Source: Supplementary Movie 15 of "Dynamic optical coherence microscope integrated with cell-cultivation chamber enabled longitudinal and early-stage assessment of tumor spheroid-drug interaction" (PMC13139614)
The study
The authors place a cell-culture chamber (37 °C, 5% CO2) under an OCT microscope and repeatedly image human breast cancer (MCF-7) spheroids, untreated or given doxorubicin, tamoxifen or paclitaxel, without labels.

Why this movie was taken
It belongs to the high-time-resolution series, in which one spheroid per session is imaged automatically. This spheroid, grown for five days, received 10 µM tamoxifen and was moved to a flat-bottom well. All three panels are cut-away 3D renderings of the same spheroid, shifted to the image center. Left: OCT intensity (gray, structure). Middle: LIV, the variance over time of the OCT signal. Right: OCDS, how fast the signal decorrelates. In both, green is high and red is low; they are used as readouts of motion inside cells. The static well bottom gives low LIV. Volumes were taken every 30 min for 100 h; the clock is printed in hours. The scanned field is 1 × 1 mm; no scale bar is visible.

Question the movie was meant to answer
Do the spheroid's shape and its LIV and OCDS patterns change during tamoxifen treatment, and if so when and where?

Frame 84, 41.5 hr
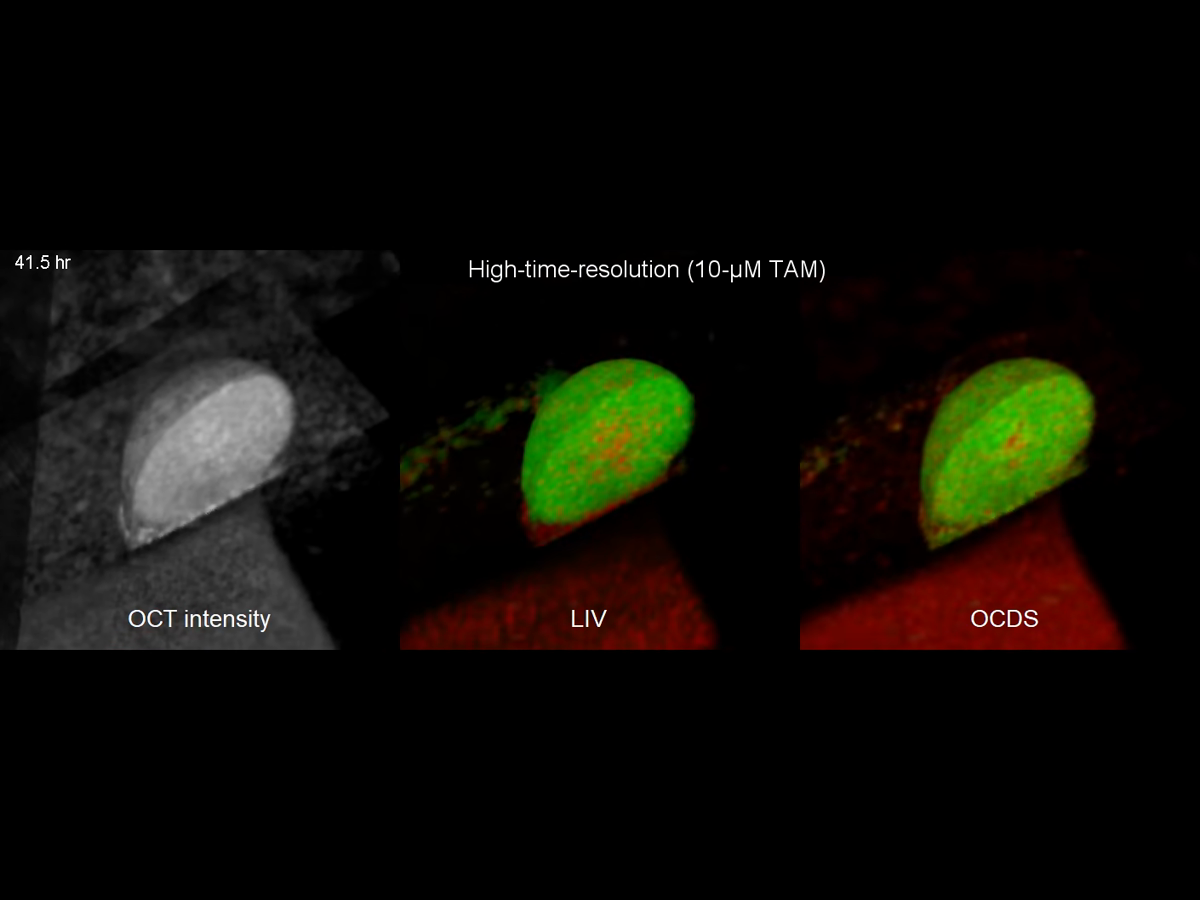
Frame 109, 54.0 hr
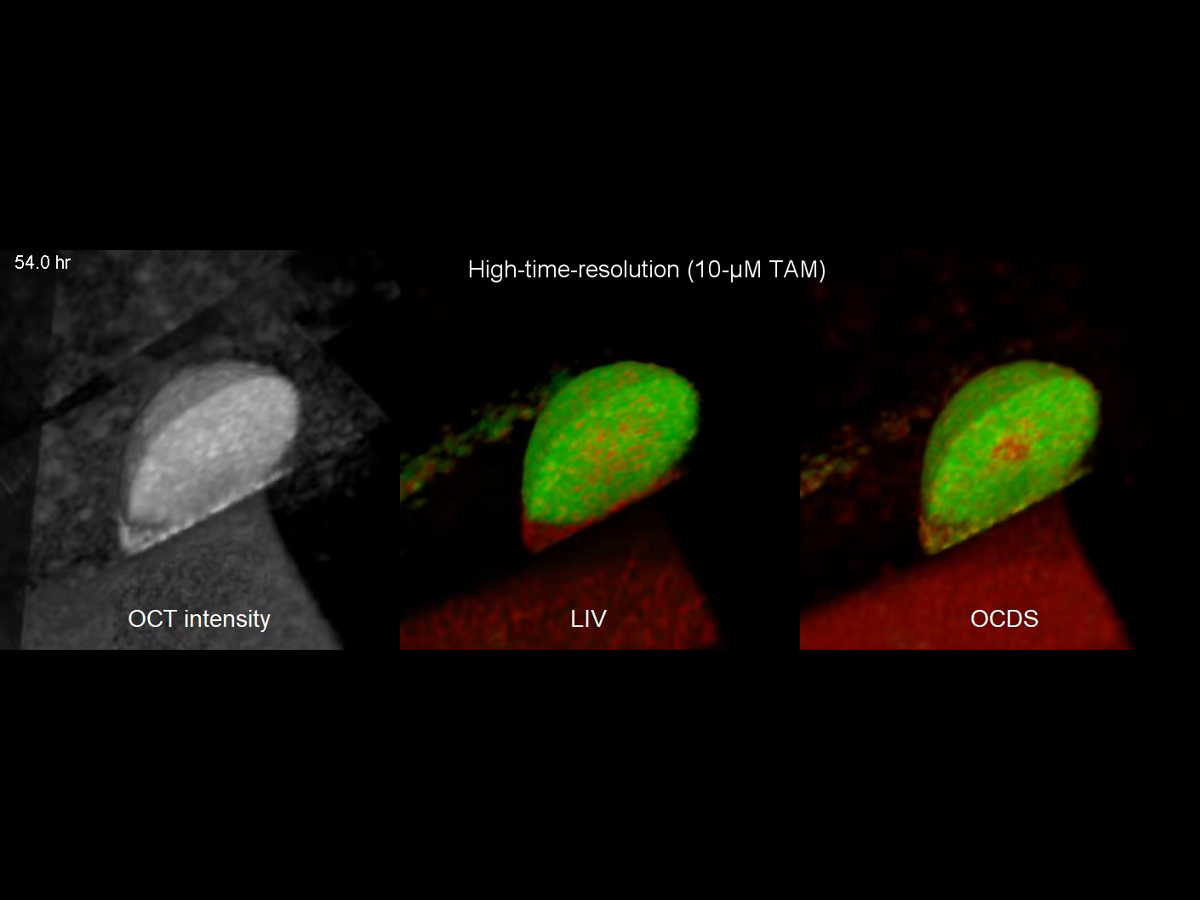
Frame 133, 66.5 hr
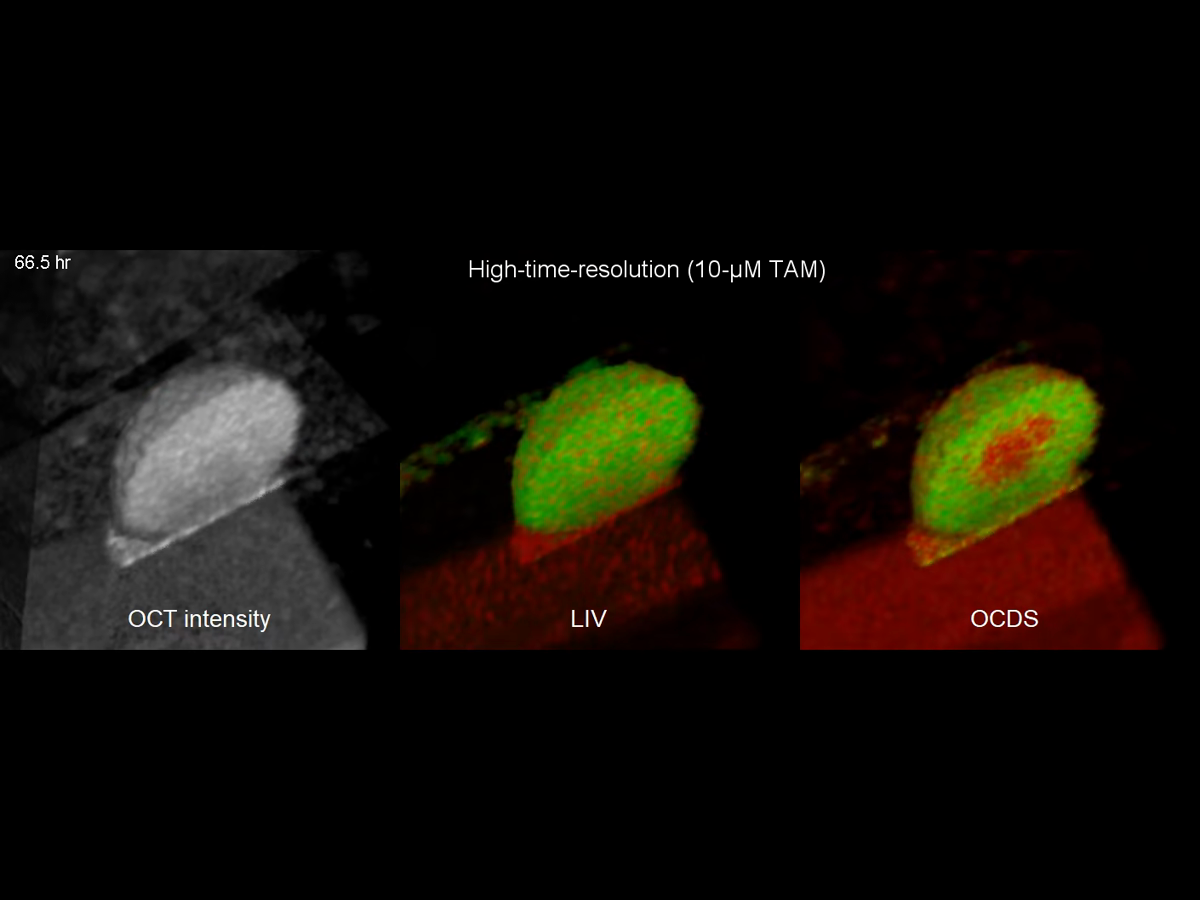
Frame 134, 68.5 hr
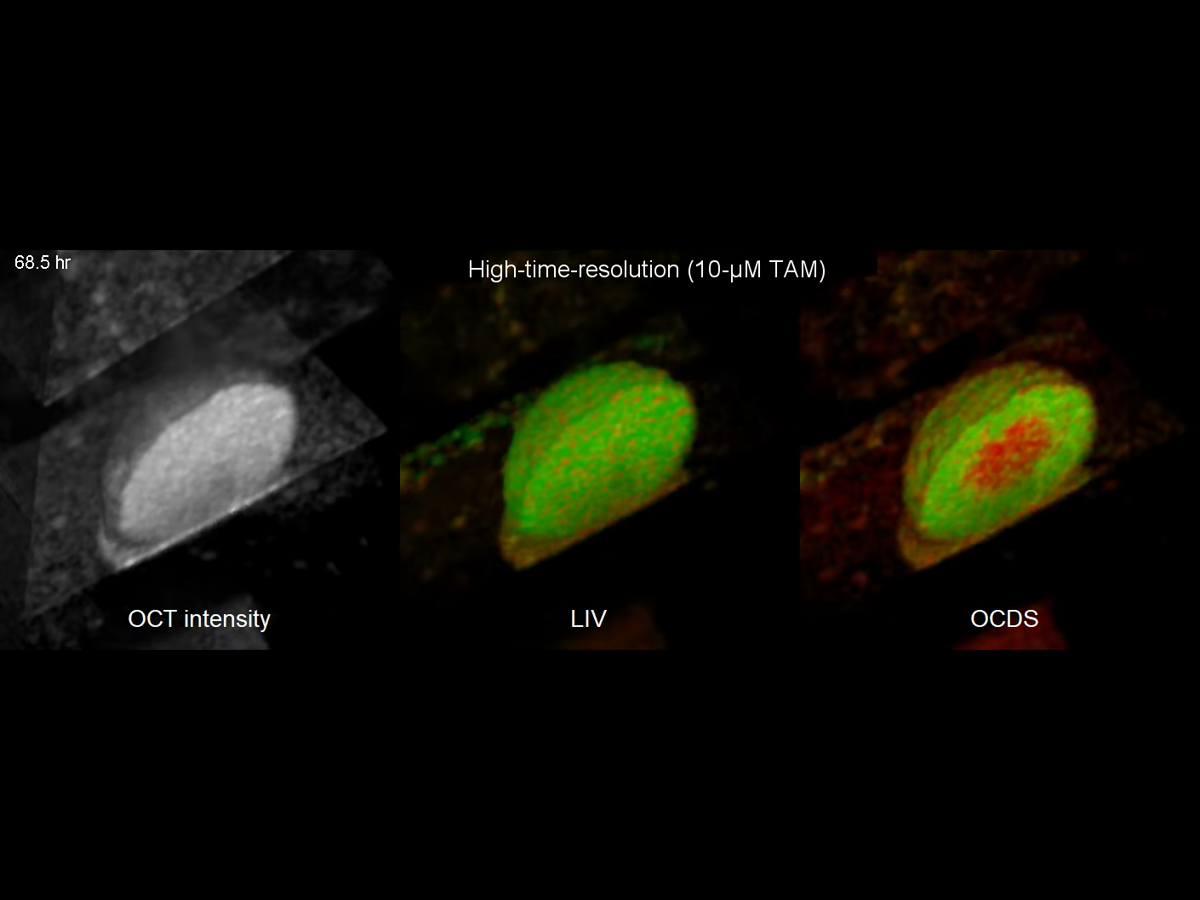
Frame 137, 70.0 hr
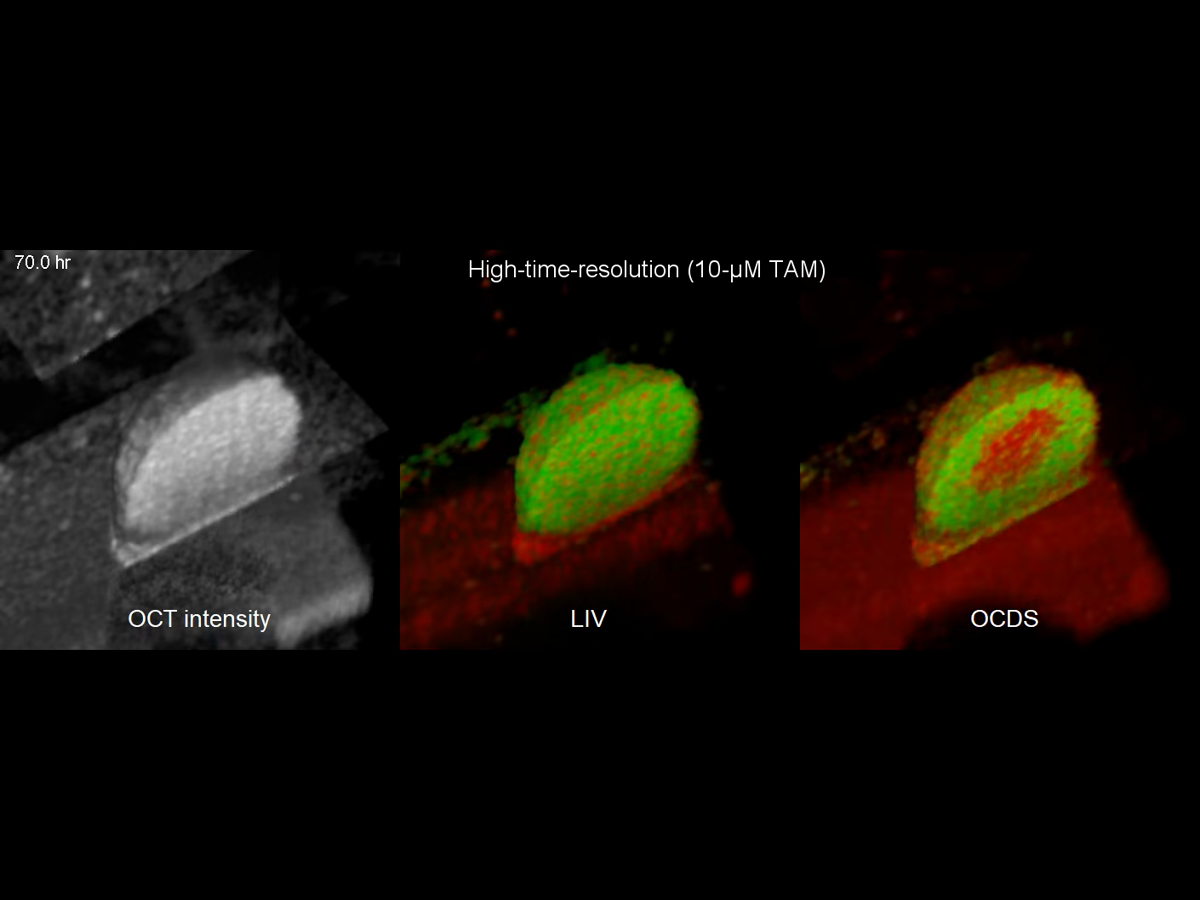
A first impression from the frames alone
Central OCDS falls for about 40 hr before LIV collapses, with an intermediate slow but large-amplitude state. Seen: the low-OCDS core grows from about 33 to 73.5 hr while central LIV levels up to the outer tissue (about 62 to 74 hr). Central LIV then falls from about 75 hr and forms a compact core by 85 hr. Over the whole movie the center visits several LIV/OCDS combinations: both low at the start, LIV low with OCDS high, LIV high with OCDS low, then LIV low with OCDS low to intermediate. A single falling viability scale cannot describe this path. Inference: high LIV with low OCDS may mean slow, large-scale rearrangement, such as swelling, vacuoles or loosened contents in dying cells. Tamoxifen is a cationic amphiphilic drug, and such drugs are known to accumulate in lysosomes and cause vacuoles. The notes say an untreated spheroid can also have a slow core with high LIV, so the intermediate state need not be drug-specific; the later LIV collapse may be.

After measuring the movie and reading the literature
Dying tumor core: two motion readouts diverge
In one tamoxifen-treated breast-tumor spheroid (1 of 6 movies examined), signal fluctuations at the center grew larger while their measured decay rate collapsed, and later died away; fast, loose particle motion in a dying core is a likelier cause than the slow motion first suggested, but this was not tested in this spheroid.

Two tests that a mechanism needs could not be run: no swiftness map or death stain exists for this spheroid, and its two replicates have no movie. What follows on cause is inference from 1 spheroid.

The observation is real. Central OCDS rises during the first day, falls from about 33 h and reaches its floor at 72-73 h. Central LIV does more than hold: it dips to 0.51 at 46 h, climbs to 0.71 at about 69 h as OCDS is lost, then falls to 0.20 by 100 h. From 46 to 73.5 h the readouts move in opposite directions (rho -0.90), for all 8 choices of region; brightness does not follow LIV. About two fifths of the apparent 'levelling up' is rim decline. Before 46 h both readouts fall together. A single falling scale cannot describe the path.

'Slow but large' is not supported. OCDS is a slope measured between 0.2 and 1.2 s, so motion that decorrelates sooner also reads low; the laboratory says tens-of-millisecond dynamics are outside this protocol. In a simulation with the same sampling, speeding up raises LIV and drops OCDS, whereas slowing lowers LIV. In the source paper, 2 of 2 spheroids with a high-LIV/low-OCDS core and a swiftness map have a fast core, which the authors attribute to leaked necrotic contents. Fast, freed contents followed by loss of moving scatterers is therefore the better reading here. A slow state with nearly all scatterers moving is not excluded, and haze from about 68 h may add to the late collapse.

Specificity is weak. The LIV rise and collapse is in 1 of 6 movies and 1 of 2 with this dose of tamoxifen; the Study-1 spheroid shows no core change. The intermediate state also occurs untreated. In the high-time-resolution control LIV plateaus as OCDS falls; with doxorubicin both fall, so a LIV collapse is not unique to tamoxifen; with paclitaxel LIV stays and OCDS drops moderately.

The paper gives both dates, OCDS core by 35 h and LIV core at 85.5 h, without discussing the lag or the LIV rise; its whole-spheroid curves do not show it. A low-OCDS core without LIV counterpart was reported for doxorubicin in 2024. What is new is the time course in one core. Computing swiftness from raw data would decide the mechanism.

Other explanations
(1) Slow, large-amplitude rearrangement, ~20%. For: simulated smooth slow motion with all scatterers moving (6-12 s) gives LIV/OCDS of 11.8/2.9 to 5.1/1.2, so the state alone does not exclude it. Against: slowing at fixed fraction LOWERS LIV, whereas core LIV rose; look-alike cores are fast. Vacuoles or lysosomes were not tested.
(2) Unequal sensitivity of two readouts to one decline, ~12%. For: it fits the control, where LIV plateaus at 0.44-0.47 as OCDS falls, and the joint fall at 34-46 h. Against: it cannot make LIV rise.
(3) Haze or debris above the spheroid, ~7%. For: haze and a shadow on the plate appear at about 68-70 h, close to the start of the LIV collapse and the flank OCDS fall, so it may contribute to the late phase. Against: core OCDS falls from ~33 h and LIV rises from ~46 h, both before the haze; core brightness does not drop.
(4) Low signal, ~3%. For: noise alone gives high LIV with near-zero OCDS (SNR ≤0 dB). Against: the core is as bright or brighter and brightness does not track LIV.
(5) Rendering, re-centering or display clipping, ~3%. Against: opposite trends in two panels of the same volumes, robust to ROI changes. LIV is clipped at 10 dB², mainly in the rim.

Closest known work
Nearest: PMC13139614 (source, opened). Same two core dates for this spheroid; same high-LIV/low-OCDS state in other spheroids with a fast-scatterer reading. Left as new: the LIV dip-rise-collapse in one core and its timing against OCDS.
PMC10858208 (opened): MCF-7, 1 µM DOX, day 3, circular low-OCDS core 'not observed in LIV', gone by day 6; 10 µM TAM lowers both readouts. Same dissociation and cells; different drug, three time points on different spheroids.
PMC8606131 (opened, passages): defines OCDS_l; tens-of-ms dynamics not measurable; core contrast clearer in OCDS than LIV; no LIV rise in the passages read.
PMC10505213, PMC12642996 (search hits, not opened). The aLIV/swiftness paper (Morishita 2026, BOE 17:322) was not found; known only through the supplement.

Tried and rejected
Automatic intensity segmentation of the cut face failed (took the dome or half the face); first ellipses ran over the plate and were redrawn. Signal level, saturation and ROI placement tested and rejected as causes. No closer report found in searches. Could not be run: swiftness on this spheroid, the two TAM replicates, death or vacuole markers.

